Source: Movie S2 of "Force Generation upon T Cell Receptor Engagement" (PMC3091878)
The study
The authors bring single human primary CD4+ T cells into contact with a model antigen-presenting cell, an antibody-coated bead on a biomembrane force probe (BFP), and test whether engaging surface receptors makes the T cell exert mechanical forces.

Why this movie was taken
It is one example from the basic experiments with beads coated with anti-CD3, which engage the TCR-CD3 complex. Single transmitted-light panel, no fluorescence. Left: a T cell held by a micropipette. Right: the probe, a 2.8 µm bead attached to the apex of a red blood cell held by a second micropipette; the red blood cell acts as a soft spring, so its deformation reports force on the bead. The operator moves the right pipette to make contact. The text cites this movie with the protocol in which the pipettes are then kept still, but the caption does not state the protocol. Frames are 4 s apart; the printed number appears to be a frame counter (1 to 135), and "time x40" the playback speed. Scale bar 5 µm.

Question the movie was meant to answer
After contact with the bead, do the T cell's shape, the bead's position and the red blood cell's shape change, and if so how and when?

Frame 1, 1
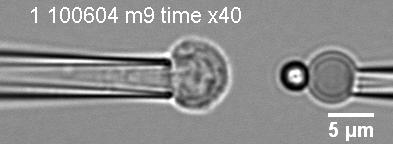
The T cell is at rest and unstimulated: no receptor has yet met its ligand, because about 5 µm of medium separates the cell from the anti-CD3 bead. Its free surface is a smooth, rounded cap with no protrusion toward the bead, and the mottled interior probably reflects the nucleus and organelles packed under a thin cortex. Pipette suction holds its rear, so part of the cell may be drawn into the bore.

In the body, a CD4+ T cell reads peptide-MHC on an antigen-presenting cell through its TCR. The associated CD3 chains carry the signal inward, and in other work this triggers kinases, calcium release and rebuilding of cortical actin, which spreads the contact and can push or pull on it. Here anti-CD3 stands in for antigen by engaging the same complex directly.

The bead's partner, a red blood cell, has no actomyosin machinery for this task; its membrane and spectrin skeleton, tensed by suction, make it a passive spring. It is nearly round now, with the bead at its apex, which gives the unloaded reference shape. A push from the T cell should flatten it and a pull should stretch it. The experiment asks whether, and how soon, CD3 engagement makes the T cell generate such forces.

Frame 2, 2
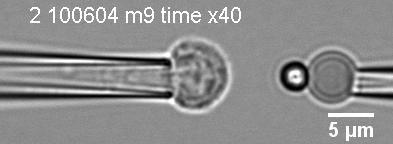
The T cell stays at rest over these 4 s: its free surface keeps the same smooth, rounded cap and sends nothing toward the bead, which is still about 5 µm away, so CD3 remains unengaged. Slight differences in its mottled interior could be organelles shifting or small focus changes, and two frames cannot separate these.

The red blood cell also keeps its round outline, with the bead at the same place on its apex, as expected of a passive spring carrying no load. This short steady stretch gives a baseline: neither the hold by the pipette nor the nearby bead has visibly provoked the T cell, although 4 s is too brief to exclude slow spontaneous shape changes.

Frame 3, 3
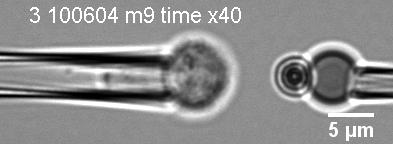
The T cell is still unstimulated: a gap remains between it and the bead, so CD3 has nothing to bind, and its free surface stays a rounded cap with no protrusion. The altered look of cell, bead and red blood cell comes from a focus shift, since all of them and both pipettes gained thick fringes at once, so the T cell's apparently smoother, wider edge is not swelling or spreading.

The bead and red blood cell keep the same centres, which means the spring carries no new load. The dark band inside the red blood cell's rim is defocus, not a change in its membrane.

The new focal plane reveals a boundary inside the T cell's pipette, roughly 7 µm from the mouth. It is probably the tip of a tongue of T cell drawn in by suction, supporting the earlier suggestion, though debris is possible. Because it was indistinct before the focus changed, I cannot say whether it moved.

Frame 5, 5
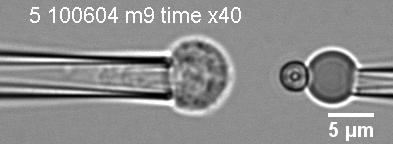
The T cell is still waiting, unstimulated: about 5 µm of medium separates it from the anti-CD3 bead, and its free surface remains a rounded cap with no protrusion. The sharper outlines of cell, bead and red blood cell come from focus returning between the last two frames, so the T cell's thinner rim is not a contraction.

The refocused view strengthens the case for a suction-drawn tongue, because the material inside the pipette has the same granular texture as the cell body and ends about 7 µm from the mouth. It is probably organelle-bearing cytoplasm. Lymphocytes in other work store spare membrane in folds and microvilli, which could supply such a tongue. Its tip shows no clear advance over these 8 s, suggesting that cortical tension roughly balances the suction, although slow creep could escape notice.

The red blood cell is round again in focus and the bead's centre is unchanged, so the spring remains unloaded.

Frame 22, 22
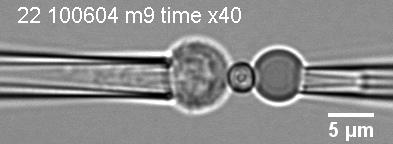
The T cell has now met its stimulus but shows no clear active mechanical response. The operator advanced the probe, and the bead reached the cell's cap between clock 8 and 11, so anti-CD3 can bind TCR-CD3 there. Receptor engagement is likely but not directly visible.

For at least the next 44 s the bead and red blood cell hold their axial positions to within about 0.1 µm, and the red blood cell stays round against a steady pipette mouth. The T cell therefore exerts no push or pull large enough to deform this spring visibly. Its cap remains rounded, without a protrusion or cup around the bead.

This quiet period could be a signalling delay: in another anti-CD3 cell from the same study, imaged with a calcium dye (Movie S1), the large calcium rise came more than a minute after contact. Weak binding or forces too small to see are alternatives. The rear is not quite still, because the granular tongue creeps roughly 0.2 to 0.6 µm deeper into the pipette after contact. Suction is the likely driver, since T cells in other work flow into pipettes like viscous drops under cortical tension (PMC10225623); whether contact softened the cortex cannot be told. By 22 the bead has slipped about 0.2 µm sideways and its centre is fainter, probably a slight height change.

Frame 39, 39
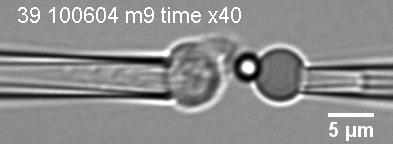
The T cell has become mechanically active, ending the quiet period. At clock 25, roughly a minute after contact, the bead swings about 0.8 µm to one side of the probe's axis, crosses slightly to the other side at 27 to 28, then swings back to about 2.5 µm off axis by 33. By 37 to 39 it has returned to about 0.7 µm. At 27 to 28 and again at 39 its focus changes while its neighbours stay sharp or nearly so, and its projected distance from the red blood cell shortens, so it is also rolling 1.5 to 2 µm in height. The right pipette is steady to about 0.1 µm and the red blood cell remains nearly round, so the T cell is probably pushing the bead around the spring in several directions, with little axial load.

The likely source appears later: a faint extension leaves the cap's upper shoulder by about clock 33, then thickens by 36 and curves toward the bead by 39. Earlier bead motion suggests that it began out of focus. The cap recedes by roughly 0.6 µm and may feed cytoplasm into it, but the tongue in the pipette also lengthens by about 1 µm, so suction takes part of that loss. Growth over tens of seconds fits actin polymerization after CD3 signalling, although a pressure-driven bleb is possible. Whether its tip grips the bead is unclear.

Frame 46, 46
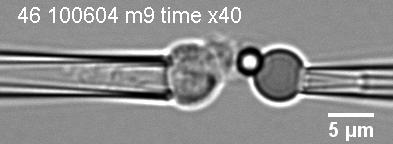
The T cell is widening its protrusion into a broad lobe beside the bead. At clock 39 a gap still separated the curved arm from the cap; by 43 to 44 the arm has thickened and that gap is largely gone. Dark granules then become visible inside the lobe, suggesting that organelle-bearing cytoplasm has followed the advancing edge, although sharper focus may help reveal them. A faint veil also spans from the cap to the bead's lower side, perhaps a thin actin-driven lamella spreading on anti-CD3, but its attachment cannot be confirmed.

As the lobe fills, the bead slides about 0.8 µm farther off axis around the red blood cell, mostly by clock 43, then drifts slightly back. The red blood cell stays round and in place, so the lobe is probably shoving the bead sideways, a direction this spring resists poorly; roundness therefore does not mean zero force. No pull is evident. Sustained, ruffled, granular growth favours actin-driven protrusion over a simple bleb, without proving it.

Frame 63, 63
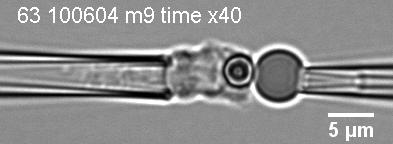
The T cell replaces its one-sided lobe with a cup that spreads along both sides of the bead. By clock 52 the lobe has flattened into a rounded cap, its contents apparently absorbed into the body or out of focus, leaving a thin veil near the bead. From 55 the veil lengthens past the bead's lower side, puts out a small pointed tip at 57 to 60, and by 63 two sheets flank the bead almost to the red blood cell. The body narrows as its granular content shifts forward, and the tongue in the pipette slides about 0.6 to 1 µm back toward the mouth, so both are probably supplying the cup. The tongue turned round at about 44, so a change of suction by the operator is an alternative. The spread strengthens the case for an actin-driven lamella on anti-CD3, as in synapse formation or phagocytic cups.

The bead swings about 1 µm back toward the axis and over 1 µm toward the T cell, its changing centre showing movement in height too. Most of this is rotation back to the apex, guided by the cup or by release of the lobe's shove. From about 59, however, the bead lies some 0.3 µm nearer the T cell than when first seated, and about as much farther from the red blood cell's centre, which rotation alone cannot produce. A weak first pull on the bead's attachment is therefore likely, while the red blood cell itself stays round.

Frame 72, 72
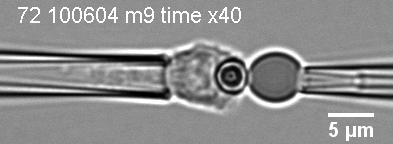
The T cell is now pulling on the bead, the first clear axial force of this movie. From about clock 66 the bead moves steadily toward the cell, about 0.7 µm by 72, while it returns to the probe's axis by about 69. The right pipette's mouth stays still, and the red blood cell lengthens by about 0.5 µm and narrows slightly. Rotation to the apex alone would not stretch it, so the bead must be attached to the T cell, probably through anti-CD3 bound to TCR-CD3.

The cell changes from reaching to gathering in. Its lower sheet draws back from beside the red blood cell to a blunt, pointed corner with a faint veil, the upper sheet stays against the bead, and the waist near the pipette fills out as the body thickens. This slow, sustained pull fits actin retrograde flow or actomyosin contraction coupled to the engaged receptors, but transmitted light cannot separate the two.

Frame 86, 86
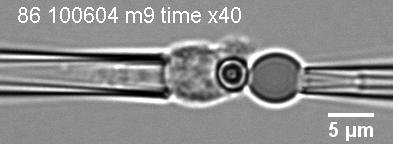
The T cell first holds its pull on the bead, then sends out a new lobe. Through about clock 81 the red blood cell stays slightly elongated while its pipette remains still, and the bead shifts no more than 0.1 to 0.2 µm along the axis. The cell therefore sustains tension with little further shortening, as if contraction and the spring's resistance were nearly balanced. Its pointed lower corner rounds back into the body, continuing the gathering in.

Between 81 and 84 a granular lobe appears beside the bead's upper flank, and by 86 it reaches nearly to the red blood cell, set off from the narrowing body by a cleft. Cytoplasm probably moves into it. Its speed allows a bleb or material swinging into focus, although its ruffled outline also fits actin-driven growth.

The bead moves about 0.4 µm toward this lobe, unlike the earlier shove away, which suggests that it is being tugged or rotated by its attachment. Axial pull persists, perhaps slightly eased, so local protrusion and sustained tension can coexist.

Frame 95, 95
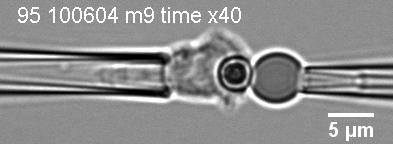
The T cell goes back from holding its pull to spreading around the bead, and the pull eases without ending. The bead moves about 0.4 µm toward the red blood cell, roughly half of it by clock 89, and the red blood cell shortens by about 0.2 µm while its pipette stays still. Its spring is therefore giving back part of its stored stretch. At 95 it is still visibly longer than wide and the bead still lies about 0.6 µm nearer the T cell than when first seated, so a net pull remains. Either the T cell's contraction has weakened or its growing front offsets part of it.

The upper lobe becomes a broad, angular shoulder continuous with the body, and the cleft opens into a shallow notch. A faint sheet emerges below the bead at about 92 and contains a dark granule by 95. The body's lower side flattens, so cytoplasm from the body is probably feeding this second cup; the tongue in the pipette hardly moves. Slow, ruffled growth over about 36 s makes a simple bleb less likely than actin-driven protrusion.

The bead's small tug toward the upper lobe reverses by 93, as the lower sheet grows, perhaps because the two sides balance. Its changed centre also indicates movement in height.

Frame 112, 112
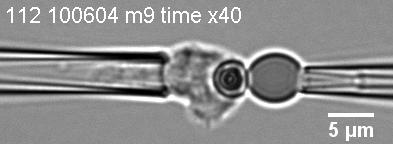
The T cell finishes its second reach and begins a second, stronger pull. Until about clock 101 the bead edges perhaps 0.1 to 0.2 µm toward the red blood cell, which is at its shortest since the first pull but still slightly stretched, so the earlier tension never fell to zero. From about 103 the bead reverses, moving roughly 0.7 µm toward the T cell by 112, and the red blood cell lengthens by about 0.4 µm against a still pipette; the rest probably comes from its attachment to the bead. The bead also swings about 0.6 µm across to the probe's axis and changes height, but rotation alone would not stretch the spring.

Before and during this pull, the surface features travel rearward on both sides: the upper shoulder recedes and flattens, while the dark granule in the lower sheet moves back over 2 µm, mostly before 103, as that sheet swells into a pointed lobe. This resembles the gathering in at clock 72 and fits actin retrograde flow, probably with myosin contraction, gripping the bead through engaged CD3. The granule moves faster than the bead, perhaps because the loaded bead resists or its coupling slips. The T cell thus appears to alternate between spreading with a weaker pull and gathering in with a stronger one.

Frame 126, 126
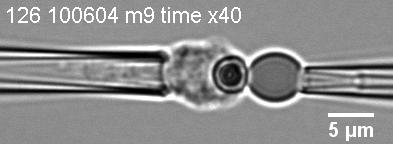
The T cell holds its second pull while gathering in one protrusion and starting others. The bead keeps its axial position within about 0.2 µm and the red blood cell stays slightly elongated against a still pipette, so tension is sustained with almost no further shortening, as in the earlier hold.

The pointed lower lobe withdraws by nearly 2 µm and merges into the body by 124. The granular material in the pipette slides roughly 0.3 to 0.7 µm deeper than at 112, so some of the cytoplasm may have gone rearward, although steady suction on a relaxing body could do the same.

Meanwhile a thin sheet appears above the bead by about 117 and broadens through 126, and a faint veil forms below it by 124. They probably mark renewed actin-driven spreading while contraction continues elsewhere. The bead drifts about 0.5 µm toward the upper side, perhaps as the lower lobe's hold weakens or the new sheet tugs, and its altered centre suggests movement in height. Spreading and pulling thus overlap rather than strictly alternate, which refines the pattern proposed at clock 112.

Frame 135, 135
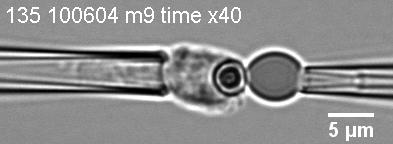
The T cell keeps its grip and pull on the bead while its spreading switches sides. The sheet above the bead draws in by roughly 0.5 to 1 µm, mostly by clock 131, leaving a smooth, tapered shoulder. The faint veil below broadens and by 135 is a ruffled lobe with dark specks, reaching almost to the red blood cell. Dark material gathers along the body's lower side behind it, so cytoplasm is probably feeding this third reach there. Ruffling favours actin-driven growth over a simple bleb.

The bead slides about 0.3 µm toward the lower side by 131, reversing its earlier drift, perhaps because the upper sheet lets go or the lower one tugs. Its slight axial excursion toward the red blood cell, 0.1 to 0.2 µm, is undone by 135, and the red blood cell stays slightly elongated, so tension persists.

Over roughly 8 minutes of contact, the T cell was quiet for about a minute, probably pushed the bead aside, then pulled, eased without letting go while it spread again, and pulled harder once more. CD3 engagement is the likely trigger, but this movie has no uncoated-bead control.

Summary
A CD4+ T cell held by suction met an anti-CD3 bead mounted on a red blood cell, a passive spring. Anti-CD3 probably engaged TCR-CD3, and signalling then reorganised the cortex, although neither molecule nor actin is visible.

The cell rested until the operator brought the bead into contact at clock 8 to 11 (about 0.5 min). It stayed rounded for about a minute, while its rear crept slowly into the pipette. From clock 25 (1.6 min) the bead swung to and fro around the red blood cell, up to about 2.5 µm off axis and also in height, as a protrusion became visible and widened into a lobe, probably shoving it. By clock 63 (4.1 min) the lobe had given way to sheets flanking the bead, and a weak pull of about 0.3 µm had probably begun near 59. The cell then gathered in and clearly stretched the spring from about clock 66 to 72, holding it until the mid-80s. Renewed spreading coincided with partial relaxation by 95 to 101 (6.3 to 6.7 min), but the spring stayed slightly stretched. A second pull began near 103 (6.8 min) and persisted to 135 (8.9 min), while small sheets came and went.

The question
Yes, all three change after contact, in sequence. The T cell changes from a smooth cap to a lobe (clock 33 to 46), then a cup (63), then a contracted body with recurring protrusions. The bead first moves sideways, with reversals (25 to 46), returns toward the axis, then moves toward the cell (from about 59, mainly 66 to 72, and 103 to 112), ending about 1.2 µm nearer than at first contact. The red blood cell stays nearly round during the sideways phase, lengthens by about 0.5 µm by 72, loses roughly half of its stretch by 101, and is restretched to about 0.6 µm by 112 and through 135.

The movie answers clearly for these changes and for pulling, because the right pipette stays nearly still. It answers only partly for pushing, which is inferred from sideways motion, and cannot by itself show that CD3 is the cause. Other movies of the study point that way: an anti-CD18 bead (Movie S7) raised only small surface ruffles, with no lobe or large bead swing in nearly 5 min, whereas anti-CD3 beads (Movies S1 and S6) drew out protrusions, rich in LifeAct signal in S6. These are single cells, not a matched control.

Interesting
1. Spreading and pulling recur and overlap, with reaches switching sides of the bead, and the pull weakens during spreading without reaching zero. A shared, limited pool of actin or membrane could make protrusions compete. The alternation is fairly clear, but two pulls in one cell do not establish a rhythm. Many cells imaged with an F-actin reporter and continuous force tracking would test it.

2. A dark granule in the lower sheet moves rearward over 2 µm, mostly before the bead starts its second pull. Cortical flow may slip past loaded receptors, like a clutch. Confidence is low, since the granule may lie in the cytoplasm. Actin speckle imaging with springs of different stiffness, and myosin II or Arp2/3 inhibition, would separate flow, contraction and slip.

3. The granular tongue in the pipette reverses with the cell's behaviour: it creeps 1 to 2 µm deeper from contact to clock 43, slides 1 to 2 µm back toward the mouth from 44 to 81 as the cup forms and the first pull develops, pauses, then moves about 0.5 to 1.3 µm deeper from 97 to 135. Cytoplasm may shuttle between rear and front, so protrusions are fed from behind. The movement is measurable, but its cause is uncertain: the abrupt turn at 43 to 44 coincides with a change in focus, and the operator may also have altered suction. Recording the suction pressure, with a cytoplasmic dye, would test this.

